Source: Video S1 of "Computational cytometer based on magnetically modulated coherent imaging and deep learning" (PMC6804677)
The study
The authors build a low-cost instrument to find rare cells in blood. Target cells are labelled with antibody-coated magnetic beads, exposed to an alternating magnetic force, filmed with a lensless holographic imager and classified by a neural network. The test case is MCF7 human breast cancer cells spiked into human whole blood.

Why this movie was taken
It is a direct view of the labelled sample under a conventional microscope (40×, 0.6 NA), not the lensless device. MCF7 cells carrying Dynabeads (epithelial-enrichment magnetic beads) are suspended in viscous methyl cellulose; unbound beads and bead clusters are also present. The magnetic actuator is mounted on the microscope: electromagnets on opposite sides of the sample are driven by square-wave current in opposite phase, period 1 s. Single greyscale transmitted-light panel, no fluorescent marker. Clock printed in seconds, 0.0 to 3.7 s; scale bar 20 µm. The direction of the magnets in the frame is not stated.

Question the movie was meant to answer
How, if at all, do bead-labelled cells and unbound beads move under the alternating magnetic field, and do they differ?

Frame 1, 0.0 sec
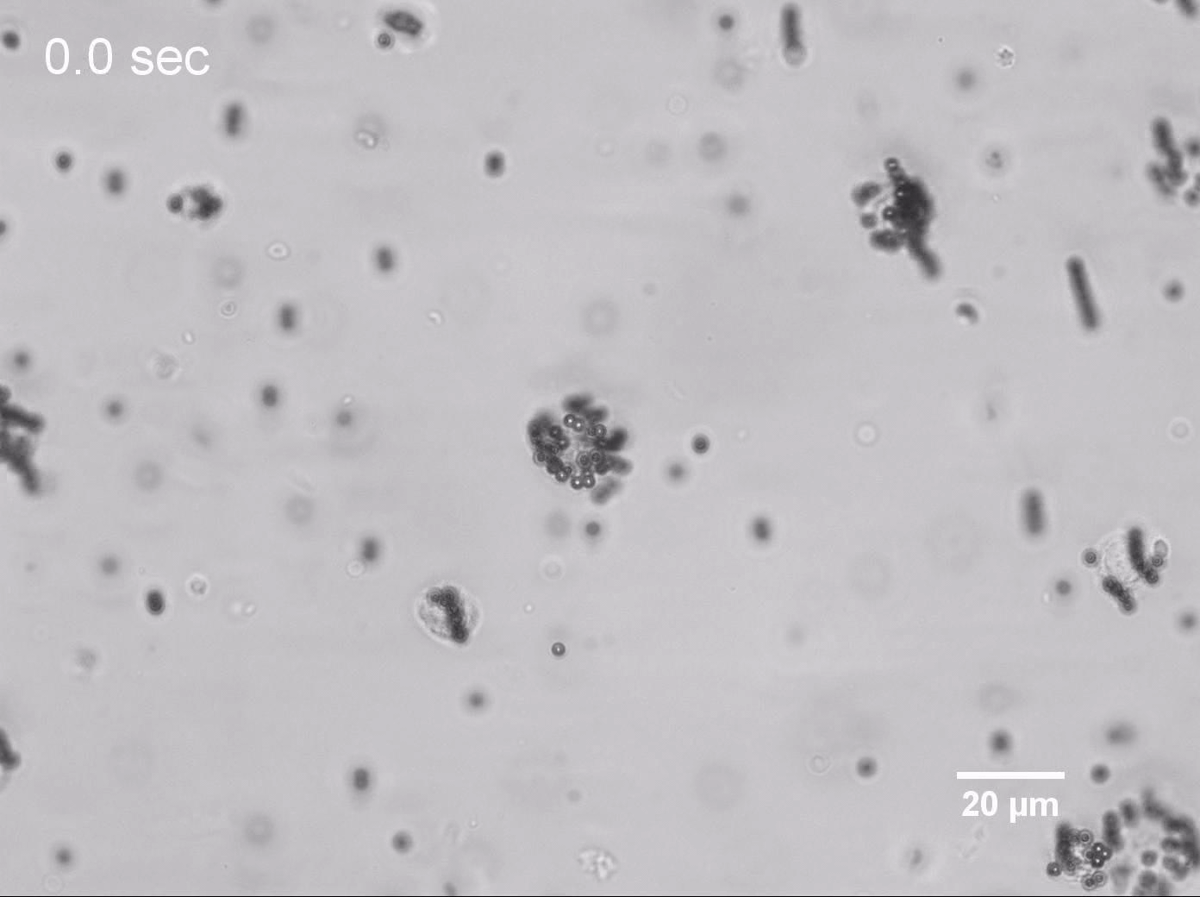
MCF7 cells come from an epithelial breast tumour. Commercial epithelial-enrichment Dynabeads carry an antibody against EpCAM (PMC2868015), an adhesion protein abundant on such cells and largely absent from blood cells, so EpCAM is probably the handle here. Each superparamagnetic bead is magnetised only while a field acts on it, so the cell is a passive cargo hauled by its surface proteins. In viscous methyl cellulose inertia is negligible: speed follows magnetic pull divided by drag, and off-centre pull should also twist the cell. The experiment asks whether a bulky cell carrying many beads answers the alternating magnets differently from free beads.

At clock 0.0 the suspension is already labelled, unevenly. The central object, about 19 µm across including its beads, is probably an MCF7 cell, its translucent body ringed by many beads and short bead stacks. Another likely cell, nearer the long free rod, carries a dense one-sided bead mass with a projecting tail, a lopsided load that could favour rotation. Smaller pale bodies, one of them beside a short free rod, carry only a few beads or one or two chains; their identity is less certain. Free beads lie scattered at many depths, some joined into rods, as expected when magnetised beads attract end to end. One still cannot reveal motion or the phase of the drive.

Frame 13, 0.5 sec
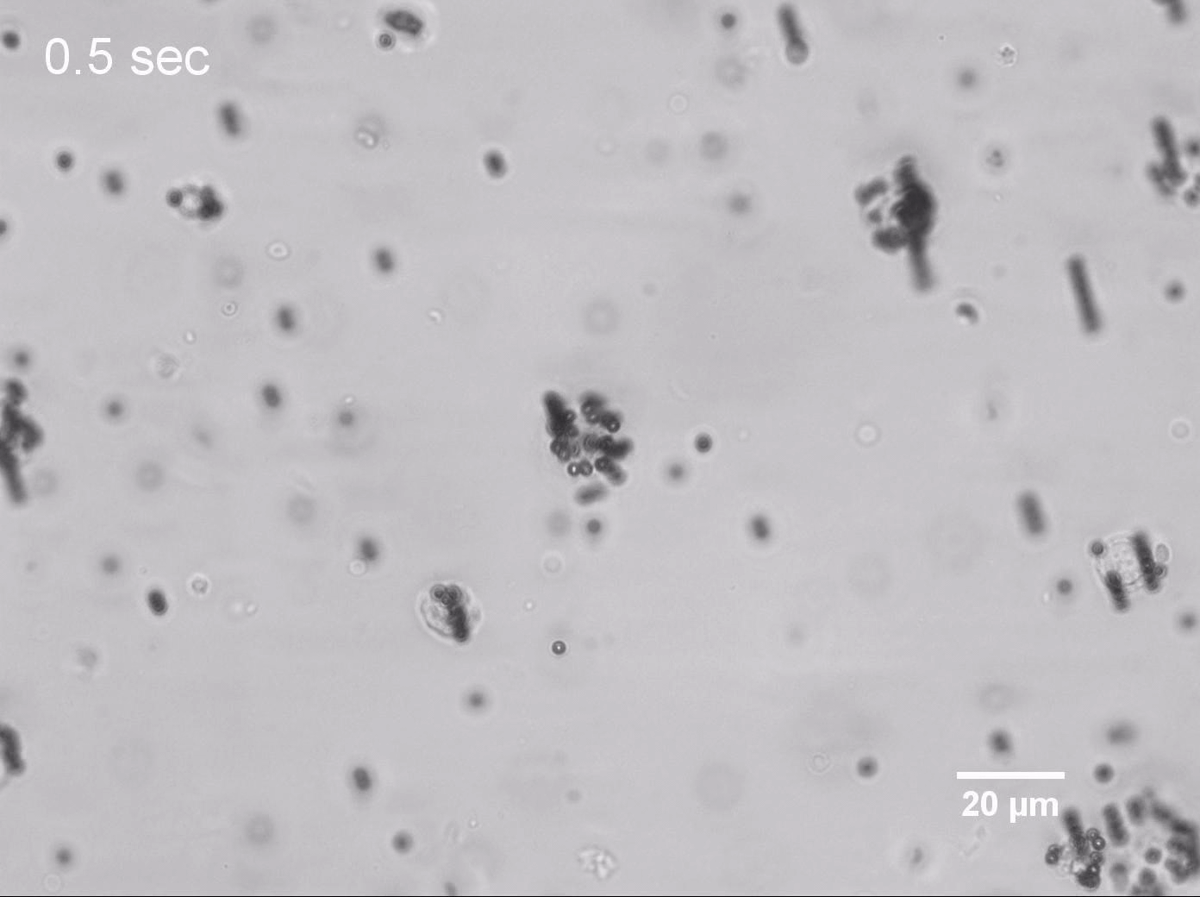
The alternating field turns the bead-carrying cells, while most free beads barely change position. The central cell's bead shell rolls partly out of the image plane: its face-on beads give way to an edge-on stack on one flank as its outline narrows, and it shifts by under 2 µm. The lopsided cell's tail swings toward the long free rod's axis by about 0.2 s, holds until 0.4 s, then partly swings back by 0.5 s. On the pale body beside the short rod, the chains end nearly parallel.

The free rod also turns early, by about 15°, holds, and returns to its first tilt, so matching end frames hide its swing. It probably reports the field direction: the tail of one turn ends by 0.2 s and the next begins between 0.4 and 0.5 s. A rod with no cell turns too, so alignment torque on chained beads probably matters more than off-centre pull. The bound chains start further from the rod's axis and catch up during the hold, and the central cell's stack keeps building while the rod is still. Body drag probably makes the cells lag.

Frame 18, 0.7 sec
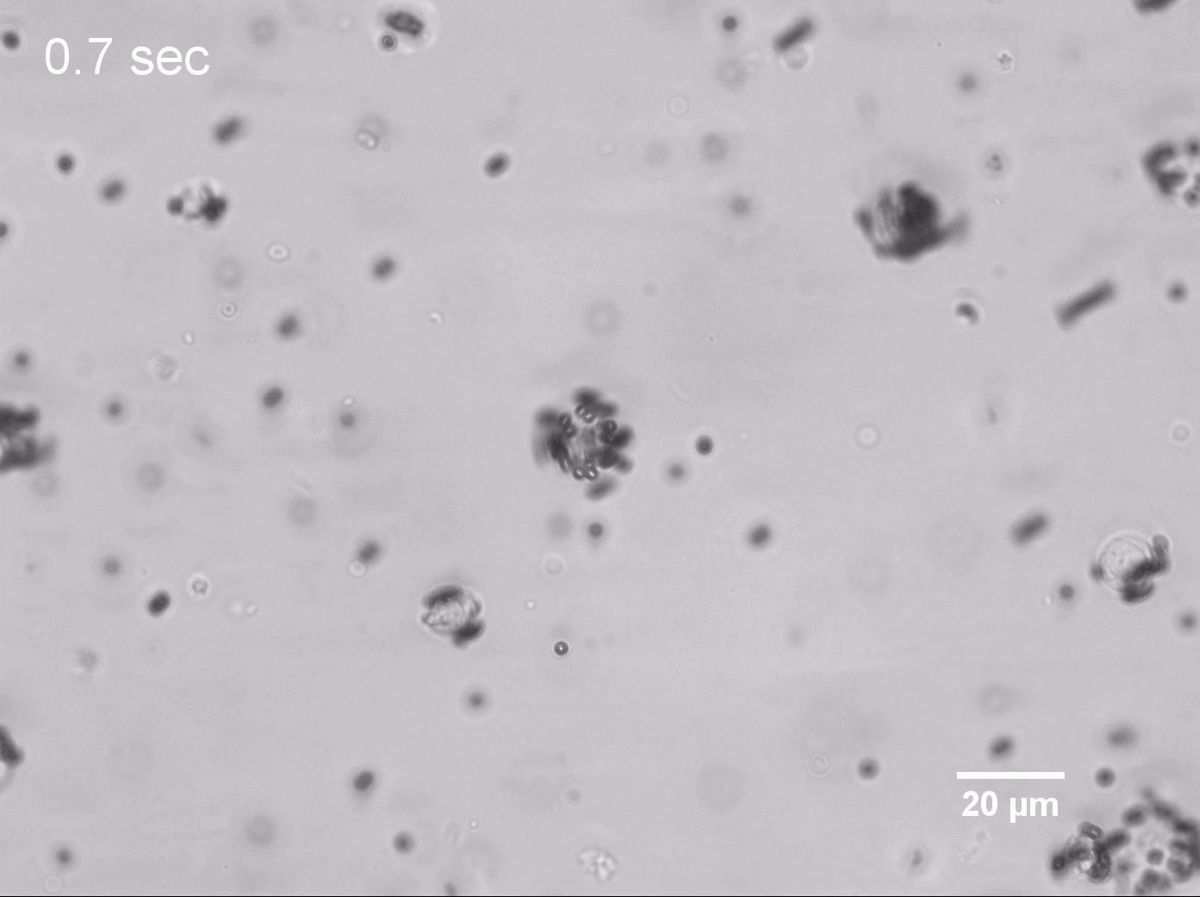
The bead-laden cells continue the turn that began just before 0.5 s, and it now becomes abrupt as the field axis swings. The long free rod sweeps roughly 105° through an intermediate, foreshortened tilt, and shorter rods turn to nearly the same angle. Polarity reversal alone should not turn superparamagnetic rods, so the field axis itself probably rotates between the magnets.

The rods also travel: the long rod shifts about 1.5 µm and the short one about 2.6 µm as they turn. Most small bead-free bodies move only 0.1–0.4 µm, but a crenated, star-shaped body well away from the cells is carried more than 1 µm the same way. Moving beads therefore probably drag the surrounding medium, and some flow cannot be excluded.

The lopsided cell's tail swings the same way, nearly in step with the rod, so drag delays this cell little. Its body also changes profile. The central cell's edge-on stack opens back into a bead ring, and on the pale body beside the short rod the parallel chains gather along one rim, consistent with rolling in three dimensions.

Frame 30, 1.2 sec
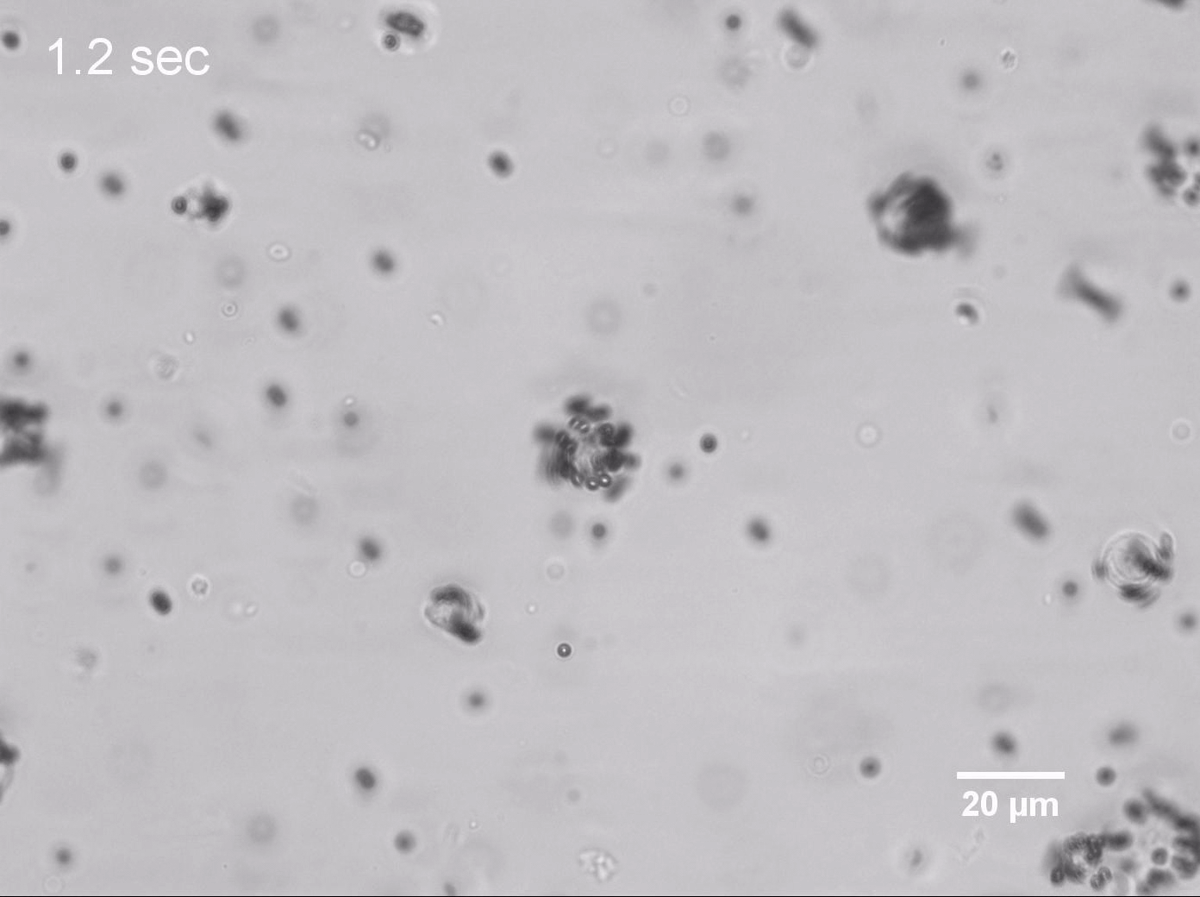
The bead-laden cells finish one turn, pause and then reverse, following the magnets through another half-cycle. The long free rod steepens by about 0.8 s, holds to 1.0 s, then swings back through its 0.7 s tilt to the opposite diagonal by 1.2 s, retracing its path. This reversal comes about half a second after the last, as expected for a 1 s drive. As it reverses, the rod also slides back by about 1.5 µm.

The lopsided cell turns nearly in step: its tail rises alongside the rod, then sweeps down and blurs. Separate beads on its paler face show most clearly during the hold, so the body is probably rolling out of plane too. The central cell stays nearly face-on. A bead stack projects from its flank during the hold and folds back by 1.2 s, possibly pivoting on its attachment rather than turning the whole cell.

Short free rods also flip tilt in place or with a small shift, so rotation alone does not identify a cell. Single superparamagnetic beads are known to align weakly with a field too (PMC12895231), so round beads could rotate undetected.

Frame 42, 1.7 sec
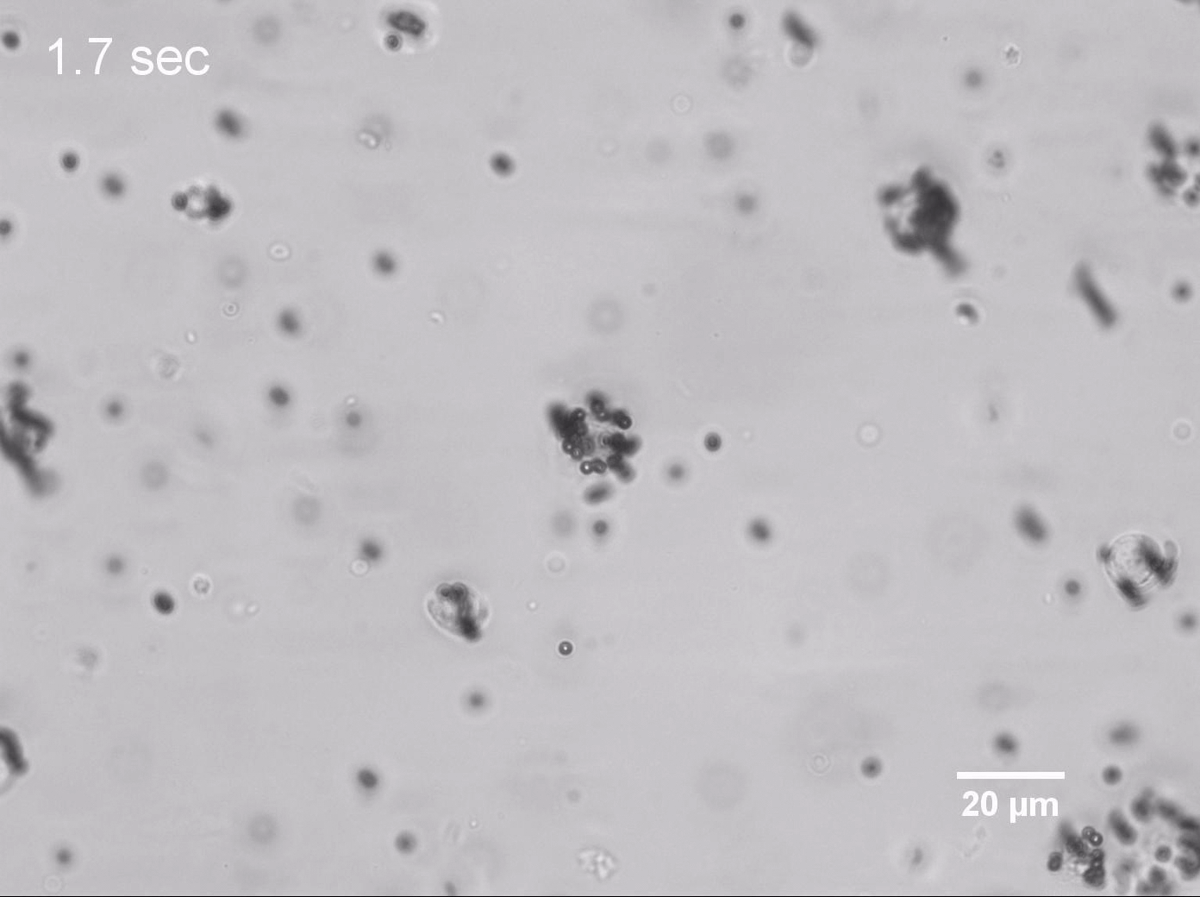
The bead-laden cells complete another driven turn, pause and start back, so their motion is repeating with the magnets. Finishing the turn under way at 1.2 s, the long free rod steepens until about 1.4 s and holds, then begins leaning by 1.6 s and swings partway back by 1.7 s. The lopsided cell's tail follows almost in step, and separate beads emerge on its paler flank during the hold, again suggesting a roll in depth. On the pale body beside the short rod, bound chains line up nearly parallel to the free rods, as expected if alignment torque acts on each chain.

The central cell turns more gradually. A dense stack builds on one flank as its ring narrows, even while the rod is still, probably because body drag slows the roll. This pose resembles the one at 0.5 s, about one period after a matching rod tilt, so the cell's path is largely repeatable. Small beads meanwhile creep less than 1 µm.

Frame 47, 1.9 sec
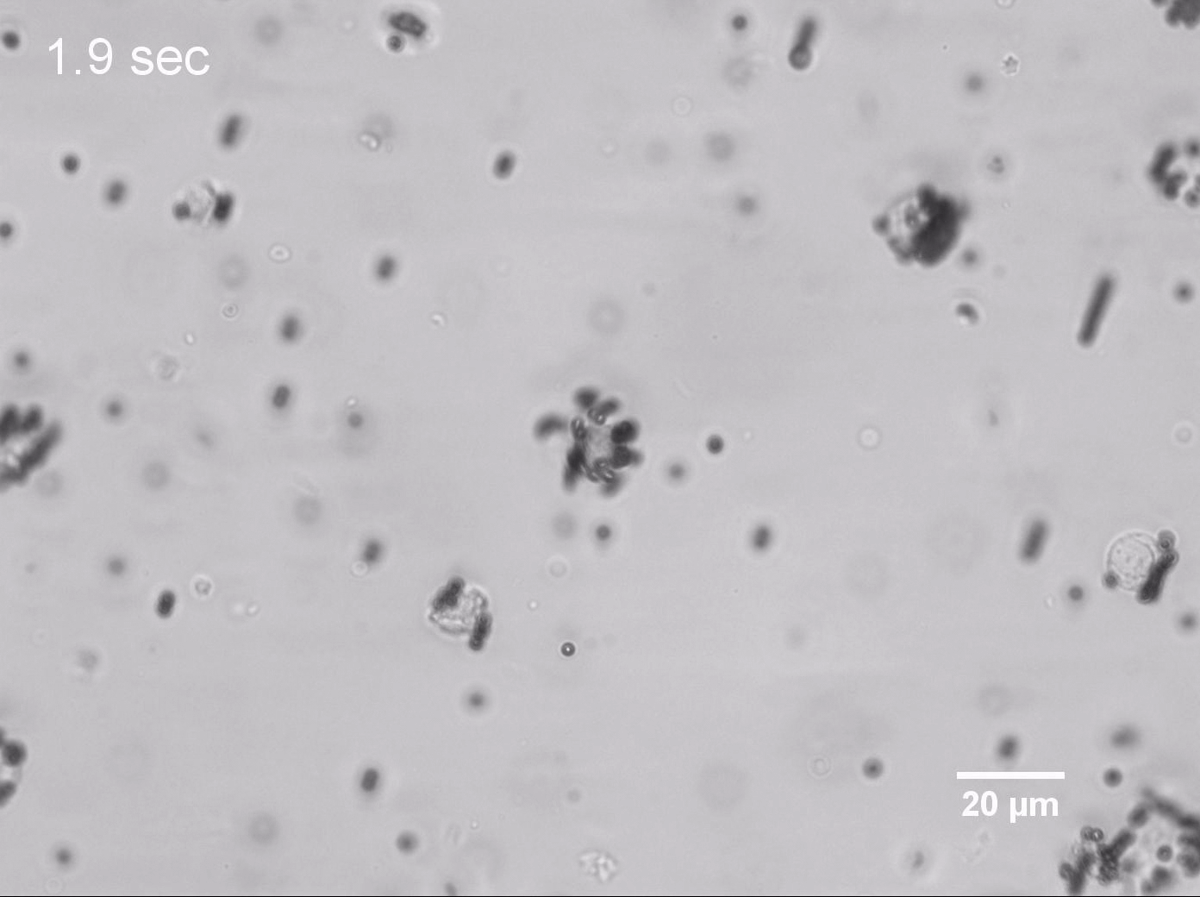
The bead-laden cells complete another driven half-turn, and their poses broadly resemble those one period earlier. After the 1.7 s pose, the long free rod's visible tilt swings roughly 100° by 1.8 s, then about another 30° by 1.9 s. It is blurred and shortened midway, so it probably tips in depth; motion blur also contributes. The shift from a fast to a slower phase suits alignment torque weakening as the rod nears the field axis.

The lopsided cell probably loses the end of its tail in this fast turn. One period earlier the whole tail swung round; now a lone round spot about 3 µm across, the size of one bead, stays where the tail pointed, with clear medium between it and the body by 1.9 s. Meanwhile a paler, beaded face emerges beside the dense flank, supporting a roll in depth. On the pale body beside the short rod, chains again gather along one rim, baring its face. The pale body below the central cell separates one overlapping bead mass into two chains on opposite flanks. The central cell opens its ring, and a stack again projects. Free rods do not merely re-tilt: they shift 2–3 µm as they turn, at least as far as the cells.

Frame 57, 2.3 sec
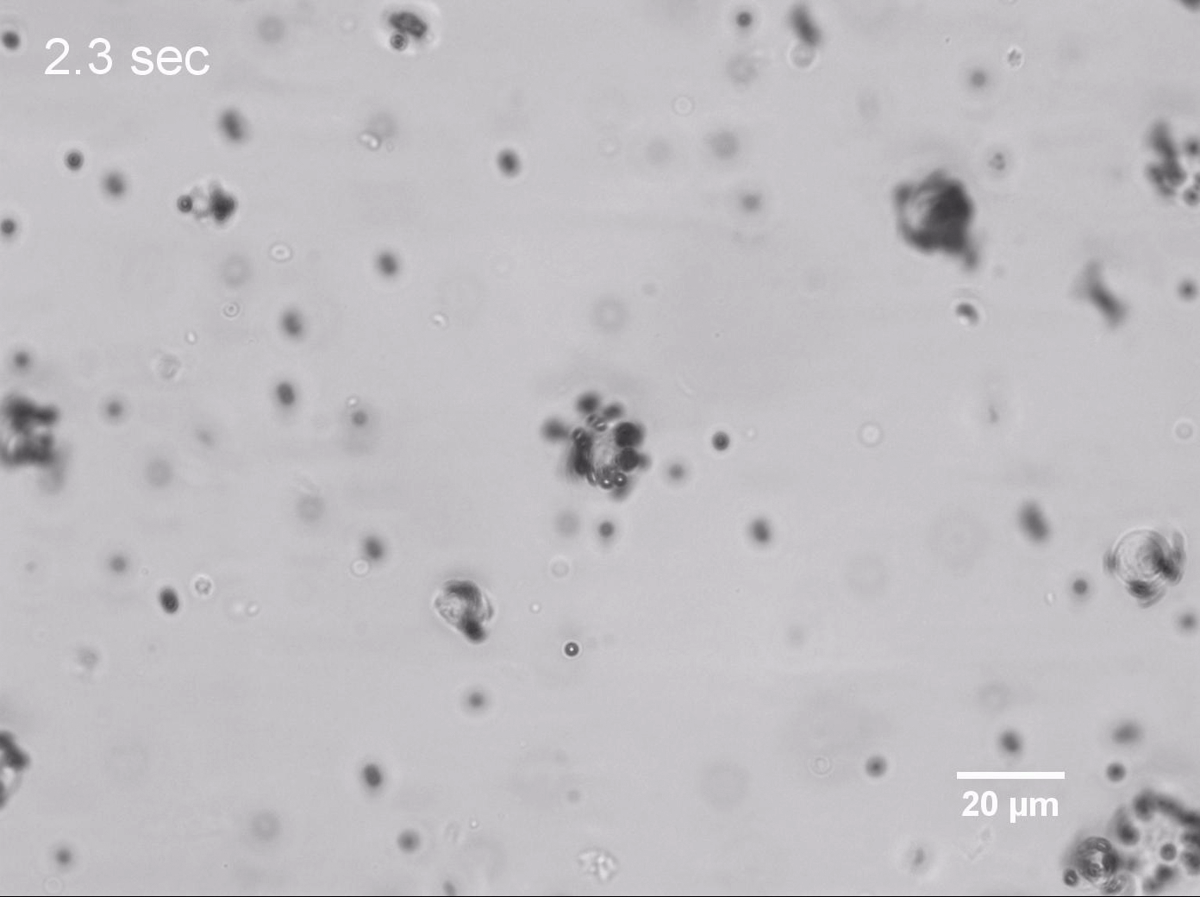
The bead-laden cells finish the last part of their turn, hold until about 2.1 s, then reverse with the magnets. This repeats the sequence of one period earlier. The long free rod stays steep, swings flatter by 2.2 s and reaches the opposite diagonal, still blurred, by 2.3 s, sliding back 2–3 µm as it does so.

On the lopsided cell, a short tail stub projects roughly parallel to the rod as separate beads become clear on the paler face. The lone bead stays put beside the opposite flank while the body turns, so it is probably free of the cell. By 2.3 s the stub has vanished and a tail projects on the other side, reaching the place of the lone bead, which no longer stands apart; the beads have probably rejoined end to end by magnetic attraction. The face beads blur, consistent with a combined in-plane swing and roll.

On the central cell, one stack extends almost parallel to the rod during the hold, then withdraws while the outer beads largely keep their order. This favours a chain pivoting on its attachment, although small shifts among the face beads suggest some turning of the cell too. The pale body beside the short rod is also mid-turn, its rim chain smeared across its face. Single round beads creep about 1 µm.

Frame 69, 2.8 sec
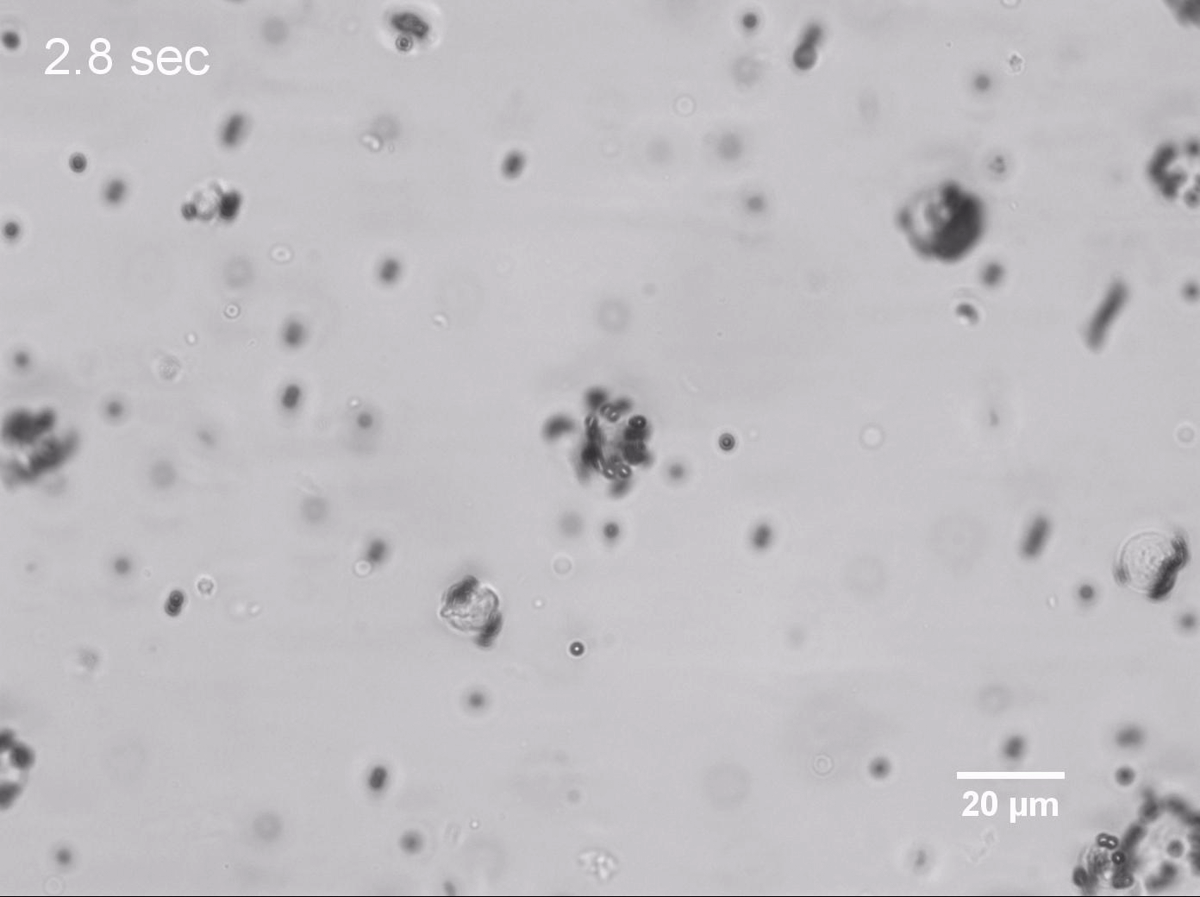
The bead-laden cells finish one turn, hold, then retrace it as the magnets switch. The long free rod becomes upright by 2.4 s, pauses to 2.5 s, tilts back, blurs and shortens near 2.7 s, and reaches the opposite diagonal by 2.8 s. The field therefore rocks its targets back and forth rather than spinning them continuously. The rod's centre also shifts about 3.5 µm.

The lopsided cell follows: its dense bead mass aligns with the rod, separate beads stand out and the tail is whole again; then the cell rounds up and leaves the tail's end behind. This time the separated piece is about 5 by 4 µm and tilts parallel to the rod across clear medium, so it is probably a detached bead pair aligning by itself. The tail is thus a chain held by weak links that part in the fast turn. On the two pale bodies flanking the central cell, parallel or overlapping chains part and move to the rims, supporting rolling. The central cell shows only a modest, slower change.

Several single beads creep about 1 µm, while most bead-free bodies move 0.7 µm or less and rock slightly in time with the rods, as if the medium were dragged along. A weak magnetic gradient plus this entrainment could explain both.

